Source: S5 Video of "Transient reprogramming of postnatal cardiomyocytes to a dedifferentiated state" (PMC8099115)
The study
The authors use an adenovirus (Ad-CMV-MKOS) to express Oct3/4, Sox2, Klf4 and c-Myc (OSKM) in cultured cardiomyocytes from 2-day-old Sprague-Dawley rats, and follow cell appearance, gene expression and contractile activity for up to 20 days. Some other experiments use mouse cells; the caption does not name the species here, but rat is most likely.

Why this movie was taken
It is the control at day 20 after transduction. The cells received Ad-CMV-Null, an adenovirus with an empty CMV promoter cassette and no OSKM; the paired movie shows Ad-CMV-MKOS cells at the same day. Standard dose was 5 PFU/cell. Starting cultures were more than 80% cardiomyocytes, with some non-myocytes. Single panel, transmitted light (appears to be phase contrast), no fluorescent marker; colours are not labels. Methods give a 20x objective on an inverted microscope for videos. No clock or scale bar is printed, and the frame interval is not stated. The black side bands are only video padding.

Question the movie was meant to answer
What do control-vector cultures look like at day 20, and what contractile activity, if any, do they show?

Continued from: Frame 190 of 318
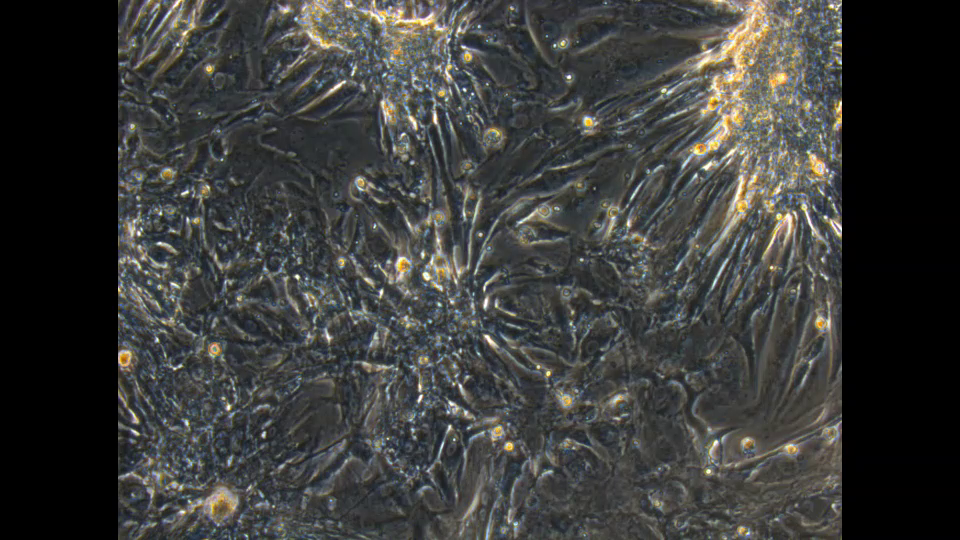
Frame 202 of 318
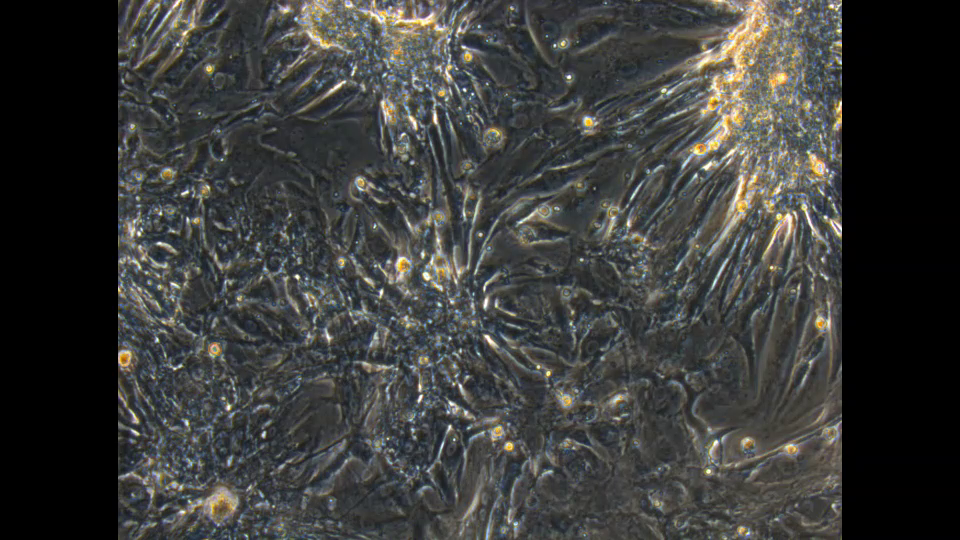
The third beat has still not come, but the upper mound is no longer quite still. A small disturbance appears on one side of it around frame 190 and turns up in patches successively nearer its other flank by frame 202, where the tissue is displaced slightly outward. A patch at the far left of the sheet creeps as well. The right mound, the central focus and the lower cluster keep their relaxed positions, so this is local activity and not a beat.

The pause since the second onset now exceeds 100 frames, about 3.5 seconds if playback is real time at roughly 30 frames per second, against about 70 frames between the first two onsets. This strengthens the case for slow or irregular firing rather than one slightly late beat. Most of the tissue probably sits with low calcium and detached cross-bridges. The step-by-step movement through the mound looks like calcium release passing from cell to cell, or weak conduction through poorly coupled cells. Either could in principle bring the mound to threshold, but motion alone cannot show that.

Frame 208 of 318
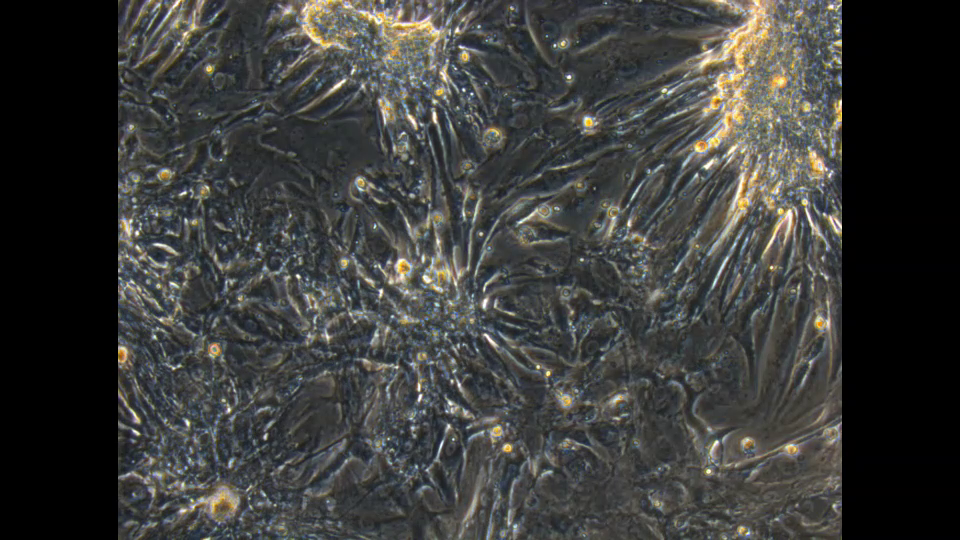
The myocytes contract for a third time, ending the long pause. Within one image, at about frame 205, every contractile area has made between half and three quarters of its pull; by frame 208 it is complete. Rounded bodies on the flanks of both mounds move inward, one left of the central focus is drawn toward it, those at the far left of the sheet shift outward, and the fan below the right mound is drawn up. Bodies on the thin, spread cells between these areas barely move.

The directions repeat those of the first two beats, so the same contractile network is probably recruited as a unit each time. The upper mound, focus and left sheet are slightly ahead of the right mound on the way up, as in the second beat, and the upper mound had been stirring just beforehand. A trigger in or near the upper mound is therefore plausible, but two partly sampled onsets are thin evidence. What varies most is timing: this onset follows the second by about 105 frames, against about 70 before. Control cells thus beat repeatedly but irregularly, because a trigger reaches threshold at variable times or because impulses sometimes fail to spread. Relaxation has not yet begun.

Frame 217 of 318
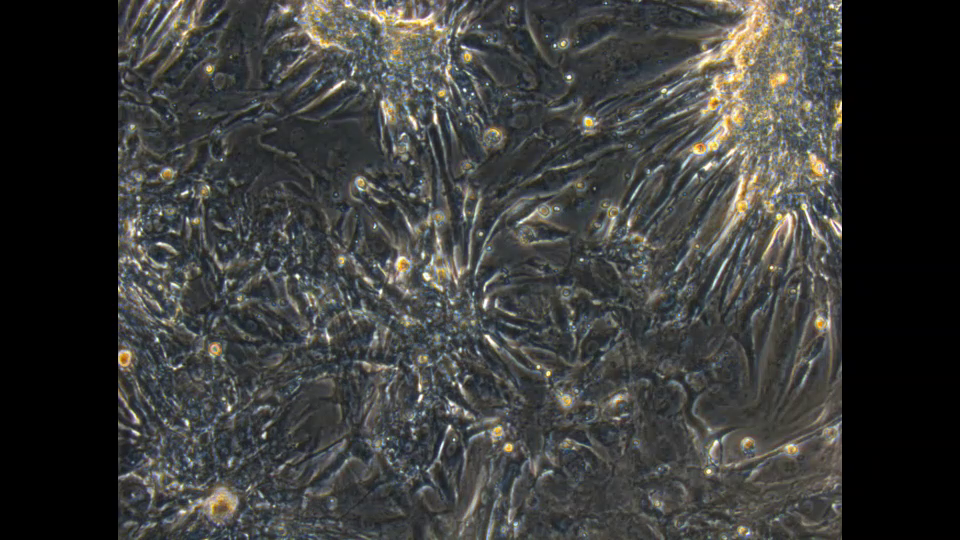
The myocytes relax, nearly completing the third beat. Rounded bodies on the flanks of both mounds move back outward, one left of the central focus drifts away from it, those at the far left of the sheet return toward the centre, and the fan below the right mound slides back. The tissue holds the pull for the first few frames, with only a slight loss, then releases in two comparable steps, at about frames 214 and 217. Bodies on the thin, spread cells between the mounds barely move.

The right mound is essentially at rest by the end, while the central focus and the lower cluster of the left sheet still keep about a third of their pull, the same stagger as in both earlier beats. Release again starts roughly six to nine frames after the pull, although this beat followed a much longer pause. The contraction cycle is therefore fairly constant while the interval varies, which places the irregularity in how beats are triggered or spread rather than in how the myocytes contract and relax. Calcium removal by SERCA and sodium-calcium exchange probably runs at a similar pace each time.

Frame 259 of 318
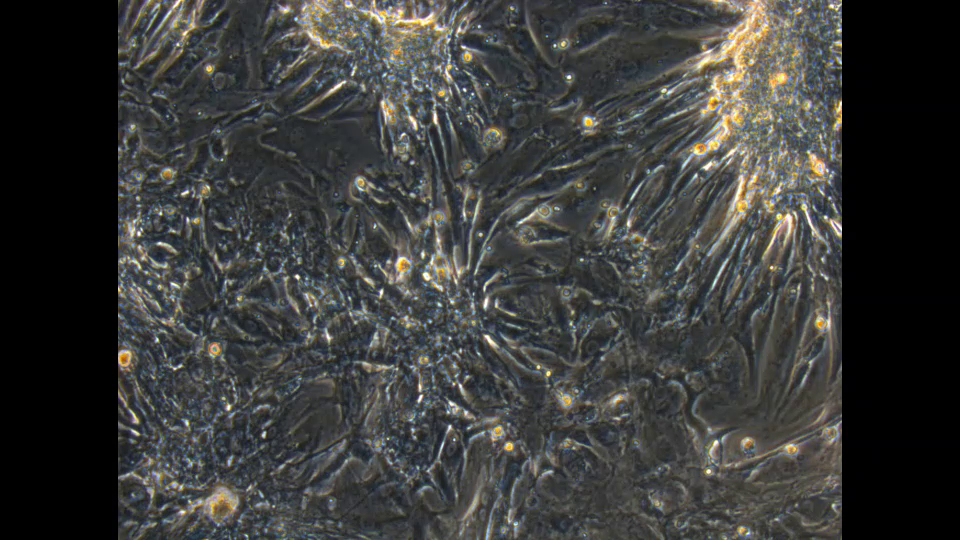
The myocytes finish recoiling within the first few frames and then rest after the third beat, and no fourth pull appears. The central focus and the lower cluster lose their last third of displacement by about frame 223, and both mounds and the sheet then keep their relaxed outlines. Two small local events interrupt the quiet: the elongated bundle above the left sheet pulls and returns around frame 235, and a patch of the lower cluster starts to shift around frame 253 and is returning at the end. Neither spreads.

The tissue-wide silence does not add to the evidence for irregularity. Only about 50 frames have passed since the third onset, less than either earlier interval of about 70 and 105, so even at the shorter spacing the next beat is not due until around frame 275. The tissue does return to the same resting shape after each beat, as expected if matrix, anchored cells and titin restore length elastically. Calcium is probably low in most cells. The local events suggest that a few still release calcium or fire without engaging the network.

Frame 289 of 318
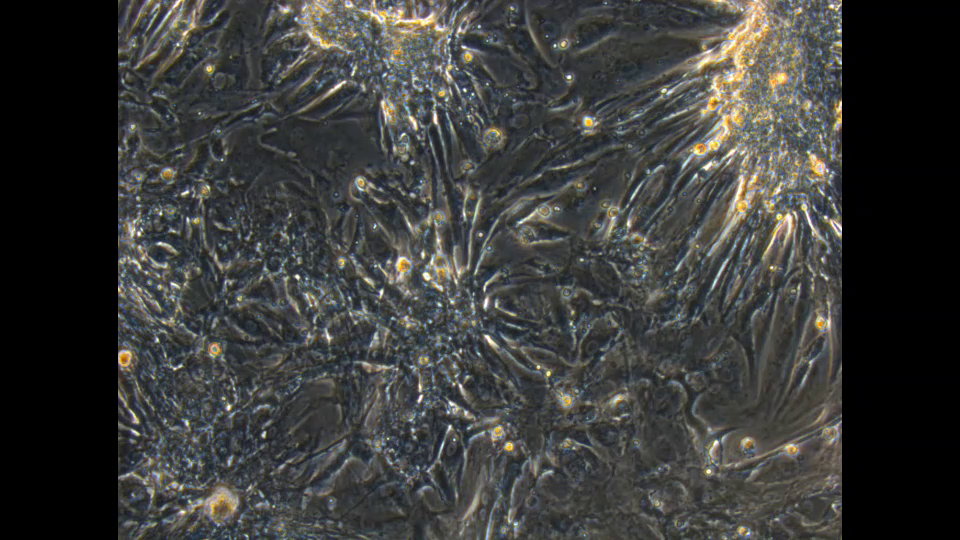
The tissue as a whole stays at rest, and no fourth beat appears, but local activity continues. Cells at the upper edge of the central focus pull and return between about frames 268 and 277, as they did in earlier pauses. A faint disturbance then shows on one side of the upper mound, and by frame 289 the opposite flank is displaced slightly outward. The same flank moved the same way just before the third beat, whereas nothing comparable led the first two. The right mound and the left sheet stay still.

About 80 frames have now passed since the third onset, so the tissue has outlasted the shorter earlier interval of about 70 but not the longer one of about 105. This argues against a return to the faster spacing, while a beat around frame 313 would still fit. The long rest is probably not a refractory period, because the second beat came after a shorter gap. More likely, no cell has yet brought the network to threshold, or local impulses have failed to spread. If the stirring in the upper mound is a precursor, a beat could come sooner than the intervals suggest.

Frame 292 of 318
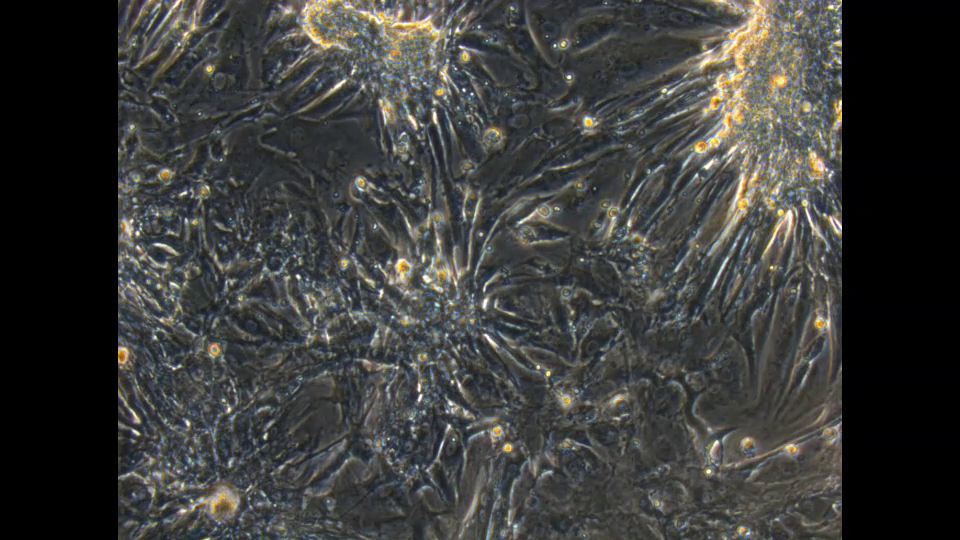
The myocytes contract for a fourth time. Within three frames, rounded bodies on the flanks of both mounds move inward, one left of the central focus is drawn toward it, and those at the far left of the sheet shift outward, while bodies on the thin, spread cells between the mounds stay put. The same directions for a fourth time suggest that one coupled network is again triggered together. Calcium is probably being released and sarcomeres shortening, but relaxation has not yet been seen.

This onset follows the third by about 85 frames, so the beat I thought might fit frame 313 came early. Intervals of about 70, 105 and 85 confirm slow, irregular firing, averaging near 20 beats per minute if playback is real time. A steady pacemaker firing every 35 frames and dropping beats could explain the first two intervals but not this one. Variable pacemaker timing is therefore likelier, though dropped impulses from a faster source remain possible.

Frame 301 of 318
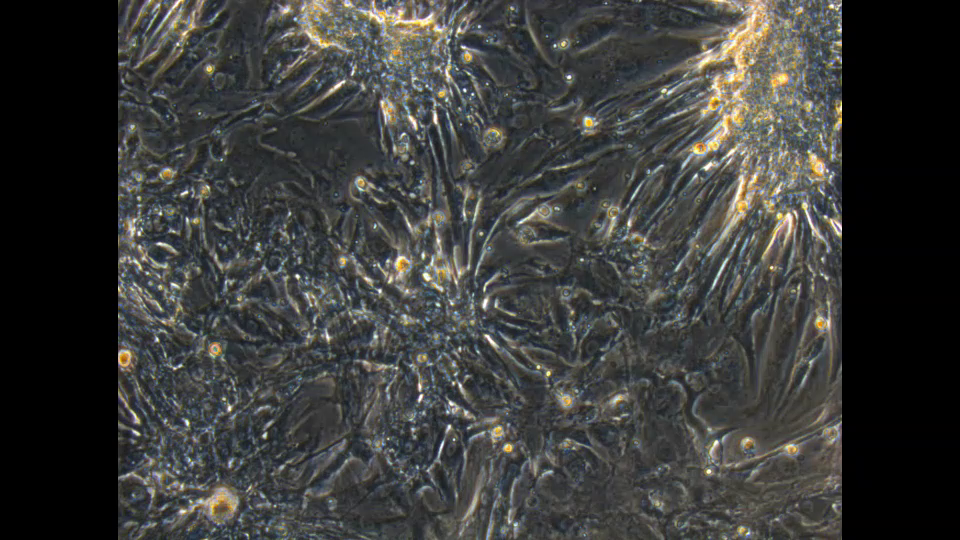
The myocytes hold the fourth contraction and then relax, so this beat too has a visible release. The pull is greatest at about frame 295. By frame 298 the right mound and the left sheet have already given back about a quarter of it, while the central focus barely moves. By frame 301, rounded bodies on the flanks of both mounds have shifted outward, one left of the focus has moved away from it, and those at the far left of the sheet have come back toward the centre. Bodies on the thin, spread cells between the mounds barely move, so the tissue itself is recoiling.

At the end the right mound is nearly at rest, but the central focus and the lower cluster still keep more than half of their pull, the same stagger as in the other three beats. Release begins roughly six to nine frames after the pull, as before. The contraction cycle thus stays fairly constant while intervals vary, again placing the irregularity in triggering or spread. SERCA and sodium-calcium exchange are probably clearing calcium while stretched matrix and titin restore length; the rest of the recoil remains to be seen.

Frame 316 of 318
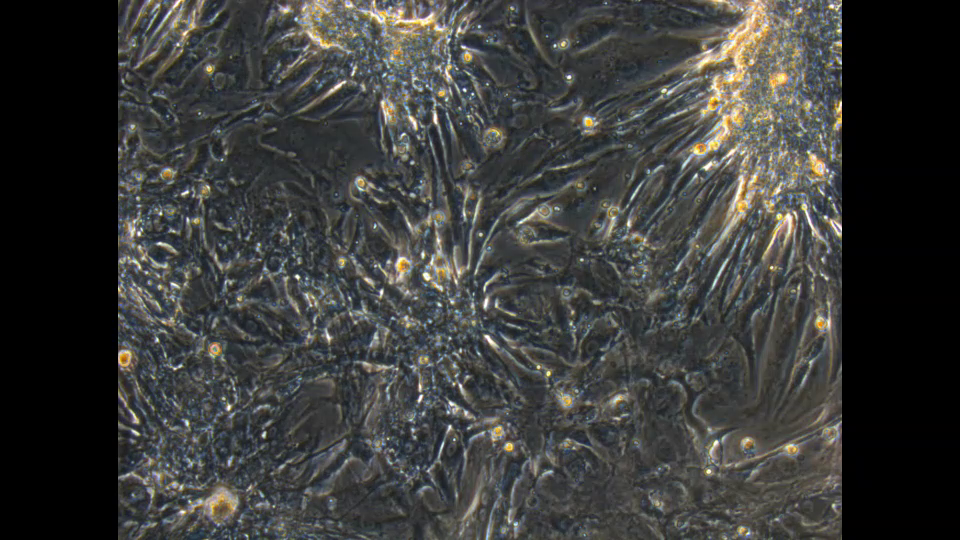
The myocytes finish relaxing from the fourth beat and return to rest. The central focus and the lower cluster of the left sheet, which still held more than half of their pull, release most of it by about frame 307: a rounded body just below the focus settles further away from it. The right mound and the far left of the sheet had little left to recover. A small residue then fades slowly, probably as cross-bridges detach while the last calcium is cleared and matrix and titin restore length. Afterwards the mounds and the sheet stay still and the long cables keep their lines.

No fifth pull appears, but only about 25 frames have passed since the fourth onset, far less than any earlier interval, so this silence says nothing new about rhythm.

Across the movie, day-20 control cultures thus keep a contractile, apparently coupled network, with four complete but small beats at uneven spacing, and small groups of cells that also move alone between beats. Whether weak pacemaking, local calcium release or intermittent conduction sets that spacing would need calcium or voltage imaging.

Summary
Twenty days after the empty vector, the culture is a mixed tissue: two thick mounds, a central focus and a granular sheet, linked or anchored by straight, elongated cells, with thin, probably fibroblast-like cells between. It contracts as a network. Mounds, focus and sheet pull together, within sampling limits, in four beats starting near frames 28, 97, 205 and 292, with nearly the same pattern and size each time. Each pull is complete within three to six frames, holds, and begins to release roughly six to nine frames after onset. Release is staggered: the right mound and the far left of the sheet let go first, and the central focus and a lower cluster of the sheet three to six frames later. The tissue then rests in the same shape. Between beats, small groups of cells in the focus, the sheet, the upper mound and a bundle above the sheet pull and return on their own without recruiting the rest.

Intervals are about 70, 105 and 85 frames. If playback is real time at about 30 frames per second, that is roughly 2.3 to 3.6 seconds, or near 20 beats per minute. Each image is held for three frames, so timings are good to about three frames.

As in other cardiomyocytes, action potentials probably trigger calcium release and sarcomere shortening; SERCA and sodium-calcium exchange then clear calcium while stretched matrix and titin restore length. Gap junctions probably spread the trigger. None of these molecules is visible here.

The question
The movie answers clearly for this field. Control cultures at day 20 are dense and heterogeneous, with mounds, radiating cables and spread cells (frame 1; essentially unchanged at frame 316). They still contract spontaneously, in small, slow, unevenly spaced beats shared by separate areas. Pulls appear at frames 25–31, 94–100, 202–208 and 289–295; releases at 34–46, 106–121, 211–223 and 298–310. The tissue as a whole is quiet between beats, apart from small local movements.

The answer is partial for the study as a whole. One field with four beats cannot give a typical rate, and the absolute rate depends on unknown playback speed. At the same assumed speed, the control fields filmed at days 3 and 10 beat every 12 to 27 frames or so, several times faster, and the one day-20 OSKM field beats in close pairs separated by long pauses. Those are single fields too, so they show that day-20 controls can be slow and do not by themselves measure an OSKM effect.

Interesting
1. Intervals vary by about half, while contraction and release stay similar. Triggering or spread, rather than the contractile machinery, is probably irregular. I am moderately confident, given only three intervals. Longer recordings with voltage or calcium imaging would separate variable pacemaking from failed conduction; they should also control temperature.

2. Small groups of cells move alone between beats, and slight movement crosses the upper mound in the last few images before the third and fourth beats, though not before the first two. Local calcium waves or poorly spreading impulses could explain this. In drug-treated rat heart muscle, waves in neighbouring myocytes can synchronise and trigger a propagated contraction [PMC6062622]. That the movements are real is fairly certain; that they trigger beats is a guess. Fast calcium imaging, and blocking store release or sodium-calcium exchange, would test it.

3. Separate mounds beat together, which suggests one coupled network, perhaps including fibroblasts, but pull through cables could mimic it: in other work, myocytes on elastic substrates can synchronise without direct contact [PMC9541716]. I am moderately confident of coupling and unsure of the route. High-speed calcium mapping, connexin 43 staining, gap-junction block and cutting individual cables would test it.

4. Cells have gathered into mounds with straight, radiating cables, and shortening is small. The inner ends of the cables are drawn in with each beat, while the broad cells beyond barely move. Sustained tension, perhaps from myofibroblasts, may have gathered the tissue and now limit shortening. The cables are clear; this origin is a guess. Earlier time-lapse, staining for troponin T and smooth-muscle actin, laser cutting and traction force microscopy would test it.

